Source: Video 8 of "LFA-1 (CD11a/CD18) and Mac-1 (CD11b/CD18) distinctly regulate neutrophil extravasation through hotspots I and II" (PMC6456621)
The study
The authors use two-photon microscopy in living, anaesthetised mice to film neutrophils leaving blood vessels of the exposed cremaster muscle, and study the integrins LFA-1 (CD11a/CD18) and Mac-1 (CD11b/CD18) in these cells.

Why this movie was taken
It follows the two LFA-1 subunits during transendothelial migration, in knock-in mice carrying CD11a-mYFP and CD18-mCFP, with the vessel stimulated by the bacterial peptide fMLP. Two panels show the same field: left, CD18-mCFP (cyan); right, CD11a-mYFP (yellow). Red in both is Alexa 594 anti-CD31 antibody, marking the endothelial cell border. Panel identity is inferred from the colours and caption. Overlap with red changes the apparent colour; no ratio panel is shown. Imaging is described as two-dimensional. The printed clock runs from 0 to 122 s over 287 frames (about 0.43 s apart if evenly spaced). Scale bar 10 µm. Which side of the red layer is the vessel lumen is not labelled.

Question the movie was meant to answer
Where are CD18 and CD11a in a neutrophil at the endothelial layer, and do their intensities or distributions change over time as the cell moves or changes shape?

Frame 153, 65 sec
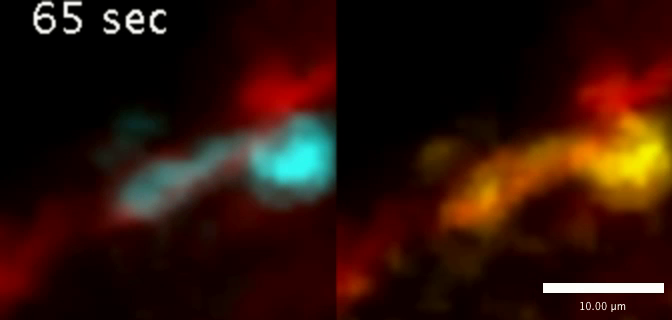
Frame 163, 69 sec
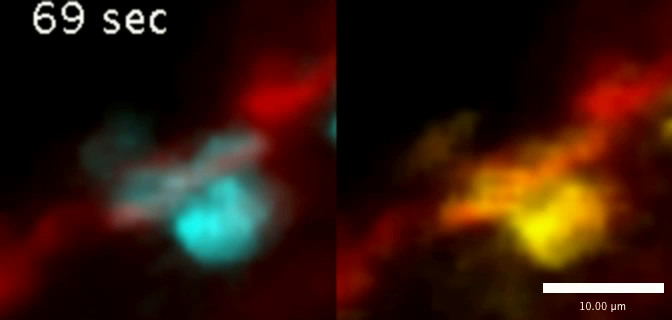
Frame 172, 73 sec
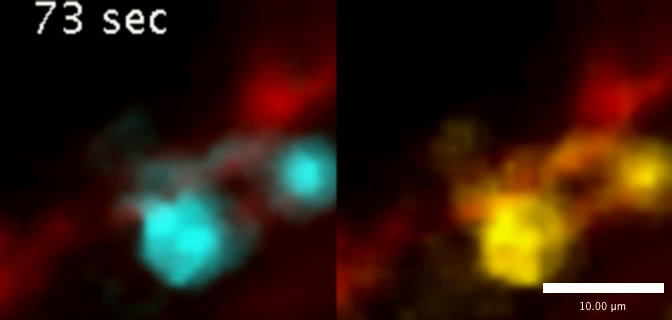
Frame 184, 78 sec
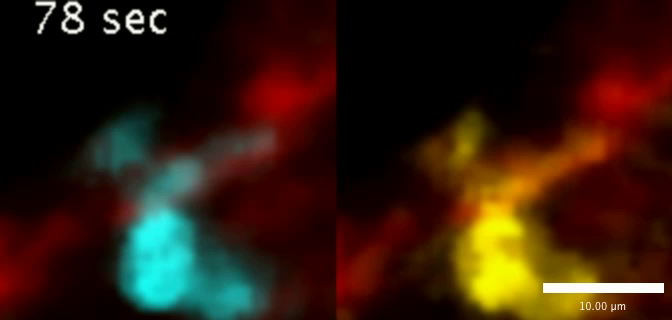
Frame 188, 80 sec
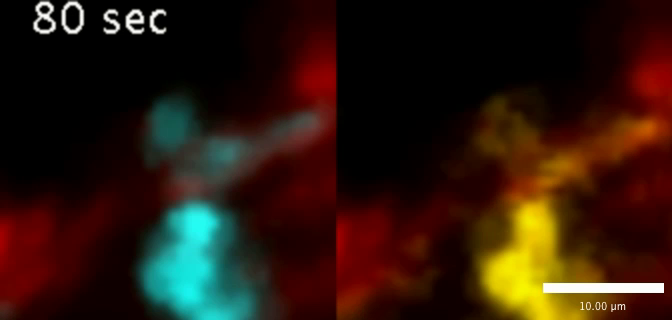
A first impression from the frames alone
A β2-positive body builds up outside the endothelium while the adjoining anchored lobe does not shrink. Frames show: a faint CD18/CD11a patch recurs from about 55-57 s, brightens steadily from about 75 s and is an angular body of 8-9 µm by 99 s, while the anchored lobe keeps or gains size and CD31 landmarks are fairly steady between breathing jolts. Established: in a simple transfer through a pore, the part left behind should shrink as the emerged part grows. Inference: the body is fed from outside this plane, or it is a second neutrophil using or gathering at the same exit site. Slow focus drift could also mimic growth.

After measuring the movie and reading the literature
Neutrophil's outer half appears while inner half stays
In one filmed event, a bright white-blood-cell part appeared outside a mouse vessel wall within about 40 seconds while the part in the wall did not visibly shrink, probably because a single optical slice shows only some of the cell.

The decisive tests are missing: this is one event in one movie, in one optical plane, with no nuclear label or z-stack. What is seen is growth outside without visible loss inside; why it happens is inferred.

A neutrophil lies in the CD31-marked wall of a cremaster venule. From about 57 s a faint CD18/CD11a patch appears against its lower lobe, on the side away from passing blood cells. It becomes a body of about 36 µm2 by 99 s. After registration to CD31, outer CD18 rises from 3 to 669 units between frames 131-140 and 231-240, half-maximal near 85 s, and CD11a follows. In frames 197-240, free of passing cells, the lobe is flat while the body rises. The first reader's observation holds.

The lobe's apparent gain needs correction. The cell had about 650 units in frames 1-7 and fell to about 200 as the CD31 picture dimmed and changed shape before frame 130. Later lobe-plus-tail values of 520-670 are a return to the start. Luminal neutrophils prevent measurement between about 65 and 83 s, when growth begins.

Slow defocus is unlikely to explain everything, but is not excluded. Breathing jolts lower the CD31 match yet leave the body-to-lobe ratio nearly unchanged at frames 197-240 (8 dim frames). Dim frames elsewhere are too few or too faint to help, jolt depth is unknown, and a CD31 landmark kept brightening.

One cell or two? Median summed signal of body, lobe and tail (996-1321) is near one luminal neutrophil section (1050-1261). One spread cell supplied from out of plane is enough. Against this, single-frame sums reach 1782, summed area (76-87 µm2) exceeds a luminal section, and the bridge between parts is only 0.5-0.7 of the lower peak, which blur could give. A second neutrophil remains possible; the authors' electron micrographs show several at one exit.

The imbalance does not repeat: in the one comparable movie, Video 9, outer and in-wall signals trade off roughly reciprocally (0 of 1). That shows this kind of sum can detect exchange. Four other opened movies are too slow to test it.

The paper already shows the body. Fig. 4a marks it as the leading part of one migrating neutrophil and Fig. 4e profiles both subunits from inside to outside. The text read does not plot the time course or discuss two cells. The likeliest account is ordinary transmigration seen in one plane, with a modest caution that cell identity was assumed.

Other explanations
Second neutrophil at the same exit (about 16%). For: body of 36-41 µm2 is near a luminal cell's section; persistent dip between the parts; total area above one section; the paper's electron micrographs show two or three neutrophils at one exit. Against: it grows in place rather than moving in, and summed signal does not require two cells. Not excluded.
Outer body or tissue cell drifting into focus (about 14%). For: plane change before frame 130 and CD31 landmark brightening to the end. Against: CD31 match already 0.93-0.97 while the body grows; body/lobe ratio, relative to its running median, is alike in dim and bright breathing phases (1.00 vs 0.99, 3 vs 8 frames, 197-212; 1.08 vs 0.98, 5 vs 9 frames, 213-240), although CD31 match drops to 0.92-0.94 in dim frames. Limits: few frames; one dim frame after 240 gave 0.89; the two at 177-196 differ in raw ratio (0.556 vs 0.332); the pre-emergence zero (4 dim frames) is uninformative because a faint patch would fall below background there; jolt depth was never measured.
Luminal neutrophil feeding the lobe (about 5%). For: bright luminal cells touch the lower lobe at frames 160-192, as growth starts. Against: a full-size luminal cell is seen leaving lower left (1050 units at 195 vs 1130-1261 at 113-115; different cells, so not a balance).
CD11a- or CD18-specific change in the body: not seen; CD18/CD11a display ratio is 1.02-1.13 from frame 197. Before that the body is too faint for a ratio (0.46 at 141-154, noise).

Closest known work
Nearest, opened: PMC6456621, the source paper. Same movie and same body, read as one neutrophil's leading edge; its hotspot I/II result also covers repeated use of one exit. Left as new: only a time course for one event, the absence of in-plane loss, and the caution that one or two cells were not distinguished.
Opened in passages: PMC3448630 (neutrophils use low-expression regions of the basement membrane aligned with pericyte gaps) and PMC11196655 (3D intravital video of neutrophil diapedesis); neither set of passages deals with inner/outer balance.
Seen only as search abstracts: PMC9672103, PMC6303217, PMC10431918, PMC10407253 (hotspots, junction breaching, uropod detachment, reuse of a site).

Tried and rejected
Phase-correlation registration failed on a library argument. Template matching with a 45-pixel limit saturated on breathing jolts and was widened. A straight-line valley measure returned 1.0 because lines could stay within one object; replaced by a saddle measure. The first phase test was void because missing values spread through the filter; redone with running medians. Lobe values at frames 156-190 discarded because luminal cells overlap. Positive control: in Video 9 the same kind of sum finds exchange, outer 283 to 554 while inner falls 776 to 457 (frames 1-140), later outer 353 and inner 560, total about 1060 to 910. It is approximate: up to 34% of inner area is near the display ceiling and the boundary was set by hand. The control also speaks against generality, since the comparable movie does not repeat the imbalance.

